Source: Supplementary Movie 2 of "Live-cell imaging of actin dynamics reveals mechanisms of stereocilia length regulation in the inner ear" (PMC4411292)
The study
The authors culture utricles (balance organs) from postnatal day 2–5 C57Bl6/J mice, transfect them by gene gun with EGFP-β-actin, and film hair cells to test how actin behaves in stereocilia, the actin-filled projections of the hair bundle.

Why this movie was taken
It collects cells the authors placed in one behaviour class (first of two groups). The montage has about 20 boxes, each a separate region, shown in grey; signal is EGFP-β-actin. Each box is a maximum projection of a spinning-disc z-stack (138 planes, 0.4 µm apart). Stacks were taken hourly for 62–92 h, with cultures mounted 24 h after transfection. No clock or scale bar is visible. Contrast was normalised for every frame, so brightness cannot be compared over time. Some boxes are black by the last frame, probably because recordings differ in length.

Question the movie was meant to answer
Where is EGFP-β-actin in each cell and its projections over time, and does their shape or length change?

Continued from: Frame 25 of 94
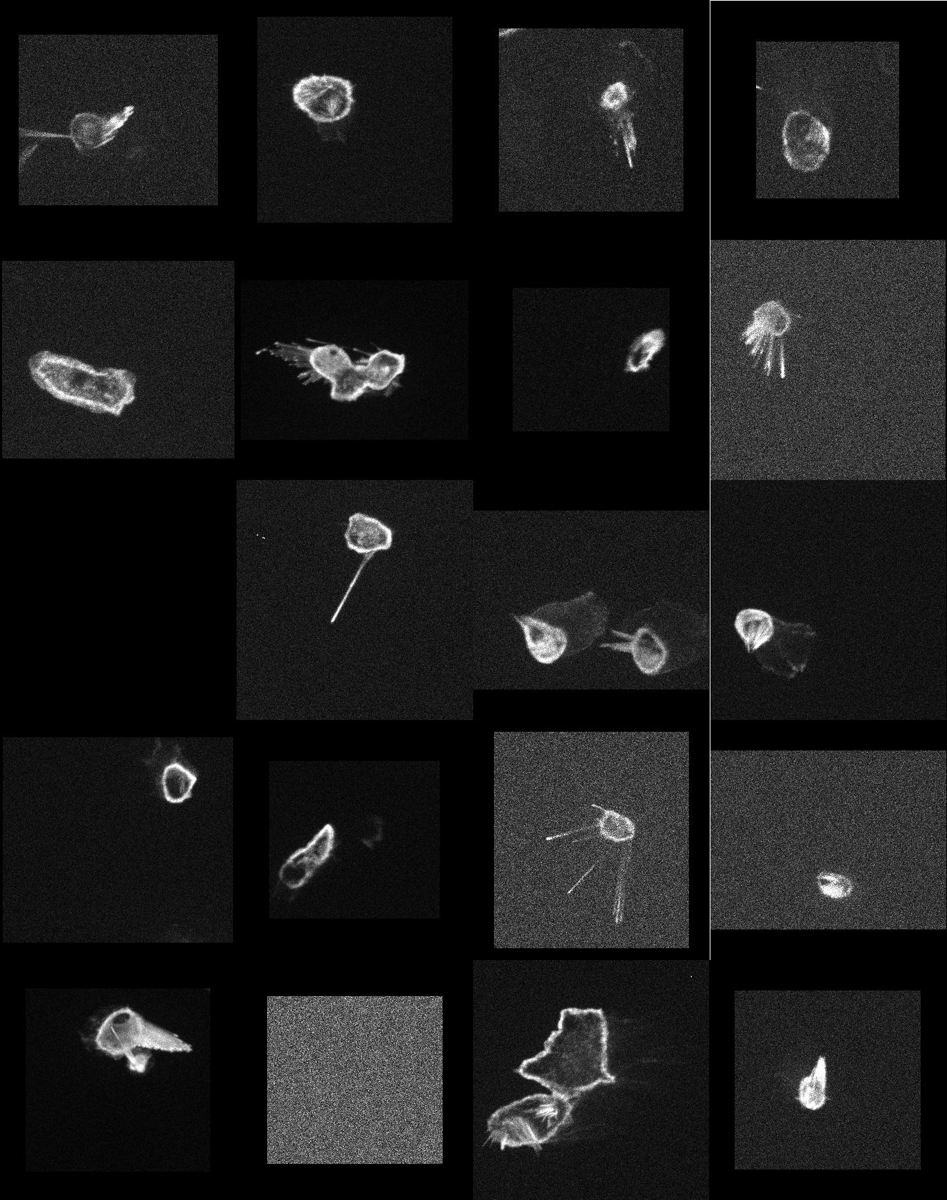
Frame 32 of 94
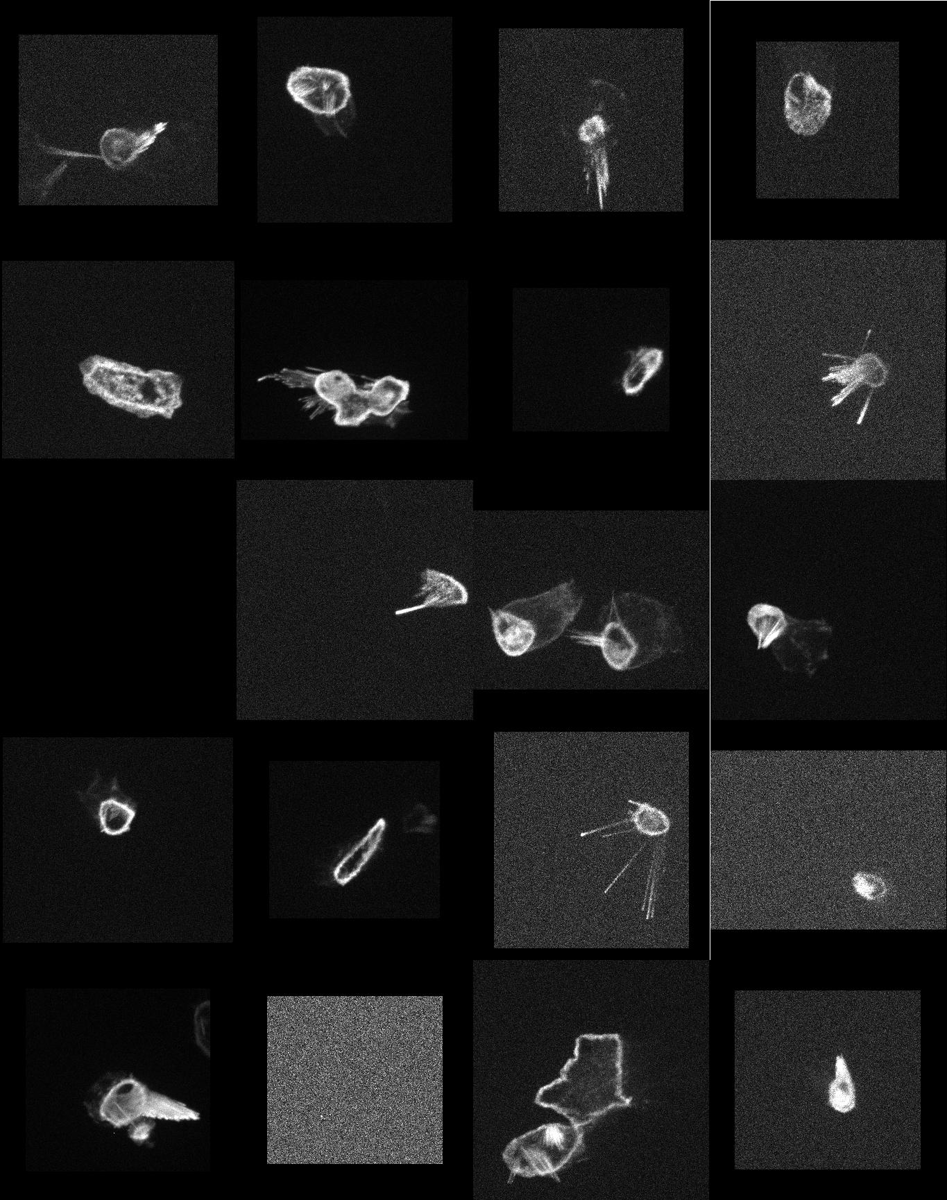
Several hair cells add actin projections in these seven hours. In the paired hair cells, a second, upright spike rises from the far cell's apex, separate from its existing tapered strands. The cone in the round cell becomes a clear tuft projecting past the margin. The lobed cell's second fan, below its splayed bundle, lengthens by about half. These appear on cells whose apical outlines change little, so assembly of new stereocilia is likely, with some help from tilt.

The polygonal cell's long process behaves differently: it swings through a wide angle and shortens in projection to roughly half its starting length. Over the same hours, the cell's cortical ring becomes a fan-shaped profile with fine, bristle-like actin structures on one side. Because outline and process change together and the process stays bright, I favour the apical surface tilting over retraction, although some filament loss could add to it.

In the elongated cell, an actin-poor spot deepens and shifts from near the middle of the apex toward one end. In other hair cells and epithelia such a spot, the fonticulus, is occupied by the cilium, which moves off-centre as hair cells differentiate [PMC13739671]; that reading is a guess here. The spiny cell's small focus becomes a compact patch and persists. The three slender processes hold their length and one resolves into several strands. The two-lobed cell returns as a single narrow ring, so its pinch was more likely tilt or depth change. The oval cell regains an inward patch beside a marginal notch, so folding looks plausible.

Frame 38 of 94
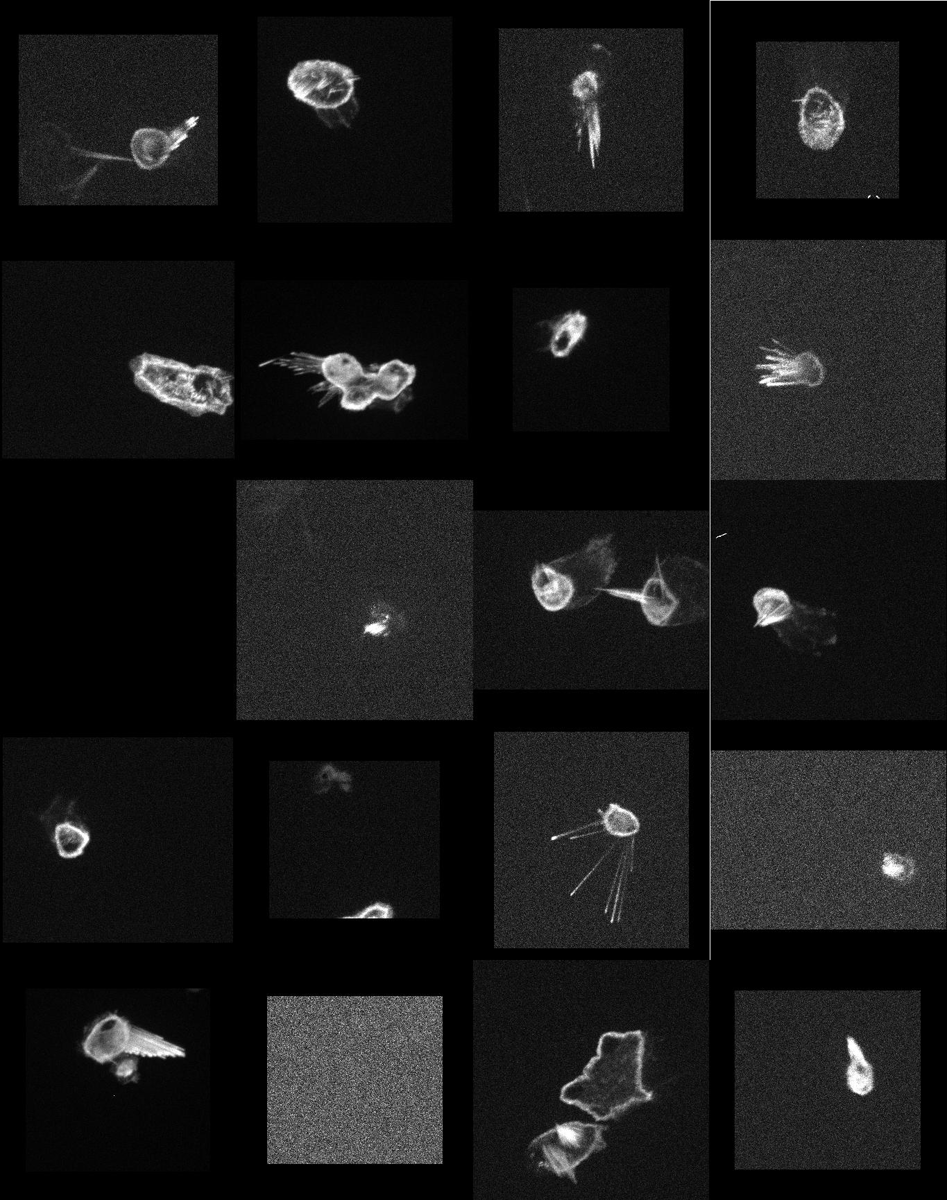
Hair bundles elongate while one other cell's actin becomes hard to interpret. In one of the paired hair cells, strands close into a single tapered spike that reaches about a third further from the cell, while its apical ring keeps the same size and shape. Zippering alone would not carry the tip outward, and tilt should change the ring, so I favour elongation by actin addition at the tips. The long process below the small ring-like apex and the bundle on the cell crossed by a neighbour's strands also gain several percent of reach. The three slender processes change little, and the splayed bundle's strands become more nearly parallel as its cell turns.

The cell with the long, swinging process loses its organised actin architecture, at least in projection. Over six hours the process shortens to a stub, the bristle-bearing fan breaks into puncta, and the cortical outline fades until mostly one compact focus remains. Tilting alone should leave an apical ring visible, so filament loss with cell deterioration or extrusion, or the apex leaving the imaged depth, now needs equal weight.

The spiny cell's actin patch persists, and the elongated cell's actin-poor spot settles near one end of its apex. The oval cell's notch and inward patch give way within an hour to a full outline with transverse texture, favouring folding or changed orientation.

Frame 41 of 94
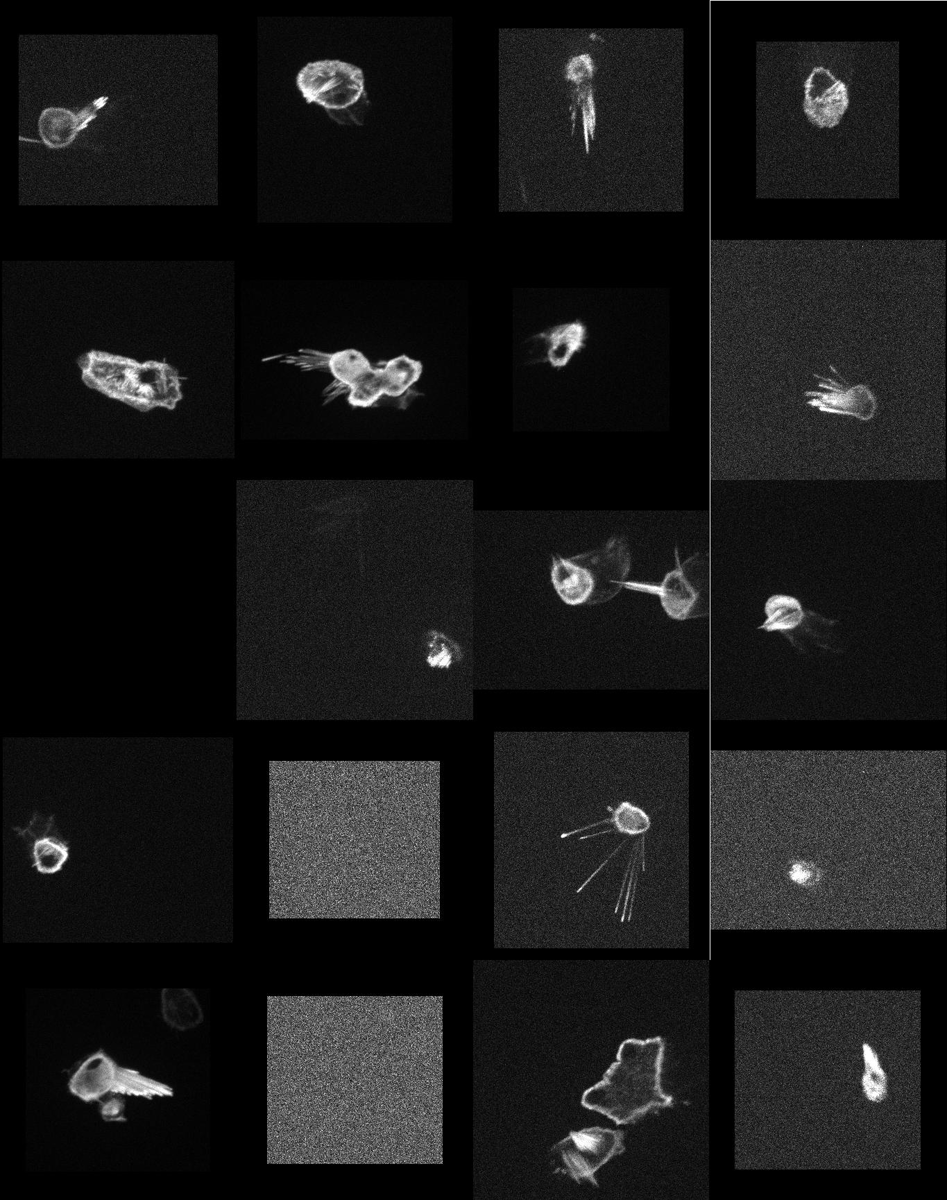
The cell I suspected of losing its actin architecture still holds ordered actin. Its compact focus opens over three hours into a cluster of short, roughly parallel rods beside a faint body, as expected if a short bundle or row of surface projections turns into view. That shifts weight back toward tilt and away from wholesale disassembly, although the long process does not return and some shortening remains possible.

Elongation continues in one of the paired hair cells, whose tapered spike reaches roughly a fifth further over an unchanged apical ring. The large tapered bundle keeps its length, the slender processes look steady, and the spiny cell's patch persists, so growth is not uniform across cells.

Cortical actin keeps reorganising. The oval cell with transverse texture gradually clears at one end, leaving a rimmed, actin-poor zone next to a textured one; filaments may be redistributing, or the apical surface may be turning. In the elongated, rough-edged cell, a bright interior patch and short rods build up around the actin-poor spot, probably a local filament accumulation or young surface projections. One cell slides progressively out of its field before only noise remains, so that loss is drift, not death.

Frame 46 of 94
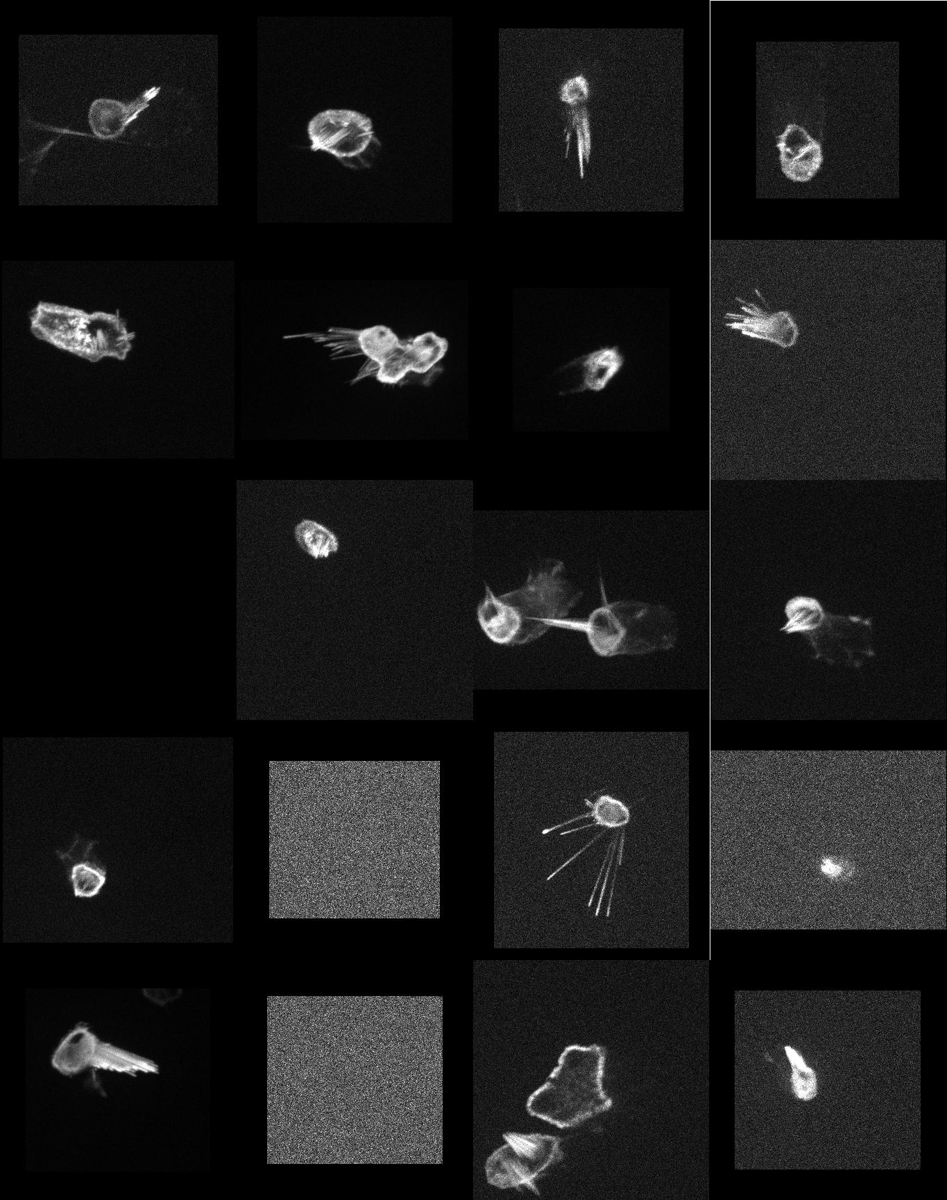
New projections appear even as depth changes come and go. On the rounded cell with straight internal cables, a thin spike emerges from the apical margin in the last two hours, where only a smooth rim was seen before; this could be a first stereocilium or a surface projection tilting out. The spiny cell's patch resolves into a dense bundle of parallel rods, so it was probably a tuft of projections seen end-on. The paired hair cell's spike and the process below the small ring-like apex both extend slightly further.

The cell I suspected of losing organised actin stays a compact cluster of rods for three hours, then regains an oval cortical outline with transverse bars within an hour. This supports tilt or depth change over disassembly, though its long process is still missing. One tapered bundle makes the same point: its cell body fades until only the projection remains, then returns. The spiny cell's lower margin also recovers in the last hour. Such shared recovery suggests restored imaging depth, with bundles above weaker basolateral cortical actin.

The slender processes look much as before, and the large bundle reaches at least as far. The small round profile beside that bundle dwindles to a faint strand, by deterioration or depth change. In the rough-edged cell, the interior patch becomes short bars along the dark gap, perhaps cortical filaments re-bundling or surface projections turning into view.

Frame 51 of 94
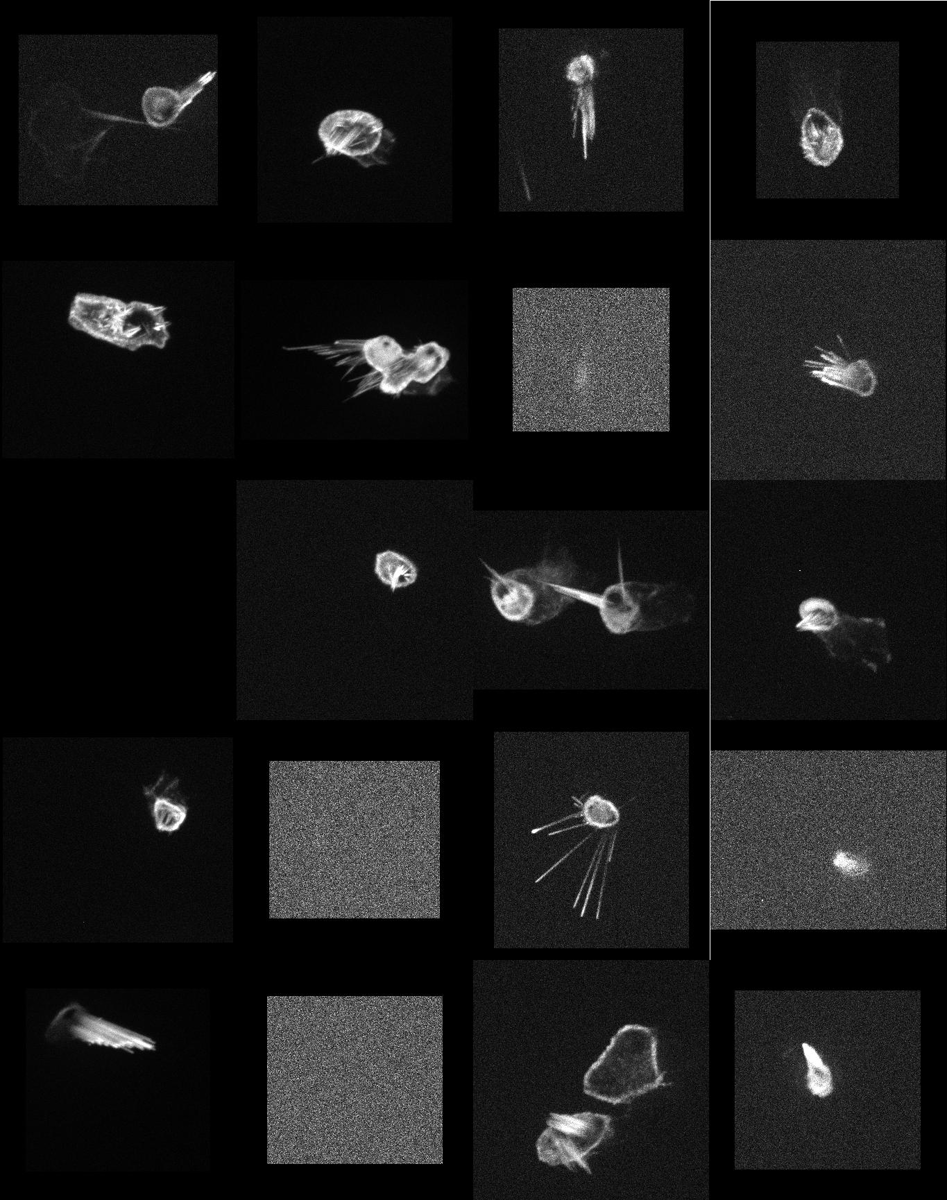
Young bundles lengthen over these five hours while longer ones change little. The lobed cell's second fan reaches about a fifth further, and the rounded cell's new marginal spike persists and thickens at its base, so it was not a flicker. The spiny cell's bundle of parallel rods now spans much of the apex toward its edge. The slender processes, the paired tapered spikes and the process below the small ring gain little. The large bundle also stays intact as its cell body fades to a partial rim by the second hour, again pointing to a depth change.

The ring-shaped cell with faint trailing processes is the main loss. It blurs, shrinks to a crescent, then leaves only a diffuse smear in amplified noise. This stepwise loss of focus favours leaving the imaged depth, though extrusion cannot be excluded.

The cell that regained its oval outline now shows a fan of short rods at one margin, as expected if short surface projections are tilting into view; assembly is possible too. The large polygonal cell's indented border gradually becomes convex and smooth, probably because junctional tension or cortical contractility redistributes. The oval cell's actin-poor end fills with texture, so that clearing was reversible.

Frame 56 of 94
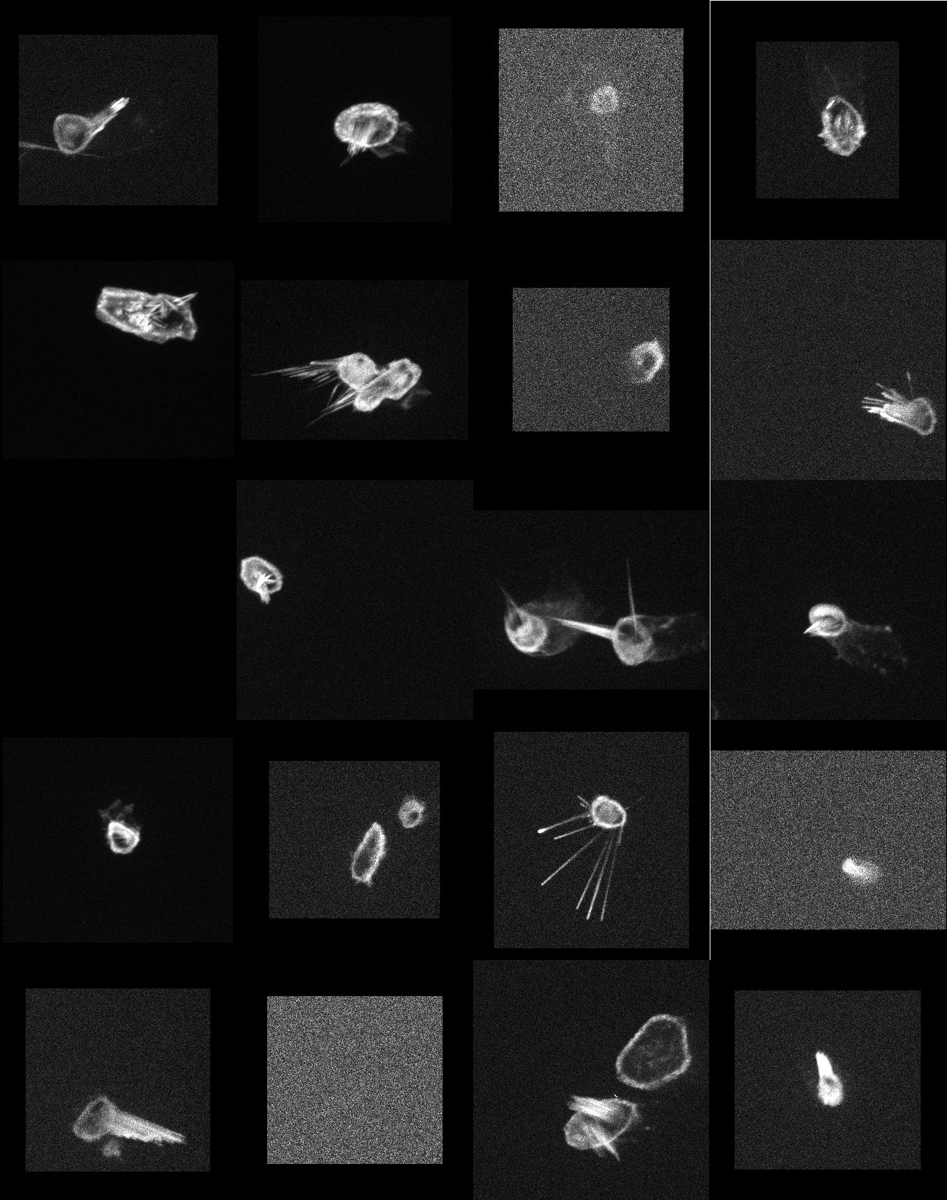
The ring-shaped cell I thought might have been extruded is probably still in the epithelium. After four hours of noise, a ring of similar size returns in the last hour, just as an elongated cortical outline appears in another empty region and the large hair bundle regains its cell body. That body had faded over the preceding hours while its stereocilia stayed bright, so refocusing explains all three better than new actin assembly. The hair cell with trailing strands below a small ring becomes a faint ring in the same hour: its strands almost vanish while the ring keeps its size, far too abrupt for stable cores to depolymerise, so the imaged slab has probably moved off them.

Bundle growth continues elsewhere. The rounded cell's single marginal spike becomes a small tuft of several strands, the spiny cell's rods now project slightly past its margin, and the lobed cell's second fan reaches clearly further, although refocusing may exaggerate the last. The slender processes and the paired tapered spikes change little.

Cortical actin keeps remodelling: in the rough-edged cell, bars fill much of the dark gap and a spike emerges at one corner over about three hours, by filament bundling and protrusion or by projections tilting into view. The fan of short rods persists and extends slightly past its cell's margin, and the large polygonal cell rounds further, so that border change is sustained.

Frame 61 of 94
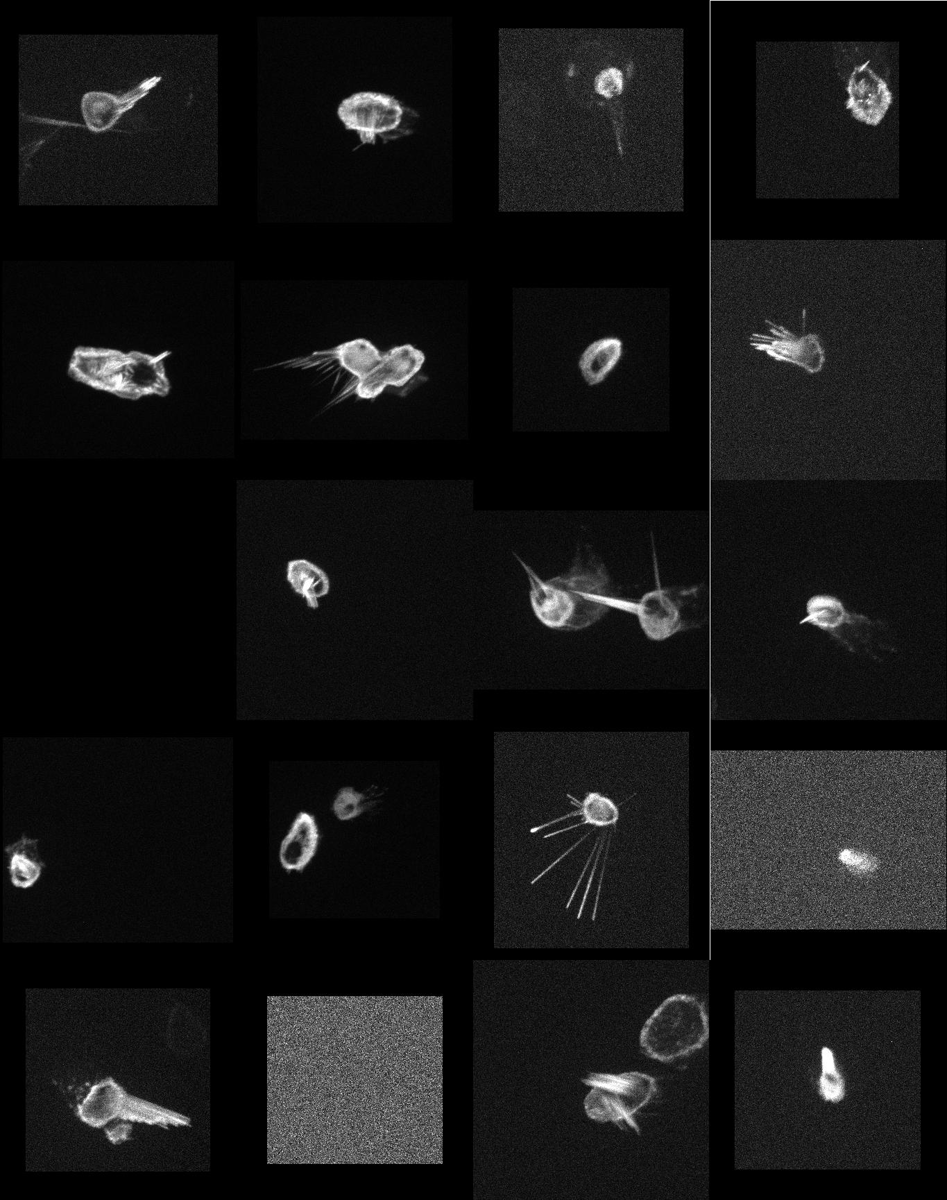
The hair bundles keep their organisation while cortical actin rearranges, and several apparent losses prove recoverable. Beside the large bundle, the small round profile that had dwindled regains an outline as faint neighbouring structures appear, so depth change now looks likelier than deterioration. Two ring-like cells also regain thin trailing processes over these five hours; recovery in separate regions fits better imaging depth, though some actin addition is possible. The slender processes look steady, and the rounded cell's tuft of strands persists at its margin, as does the spiny cell's projecting bundle.

In the rough-edged cell, the bars filling the dark gap withdraw to its border within about three hours, while the corner spike persists. The filling was therefore reversible, through cortical unbundling or folding of surface projections, and the actin-poor spot itself is lasting. The fan of short rods closes into a narrow tuft beyond its cell's margin, probably by the projections gathering or tilting rather than growing. In the oval cell, transverse cables become more punctate and a marginal spike emerges over about three hours, by filament rebundling or a changed view.

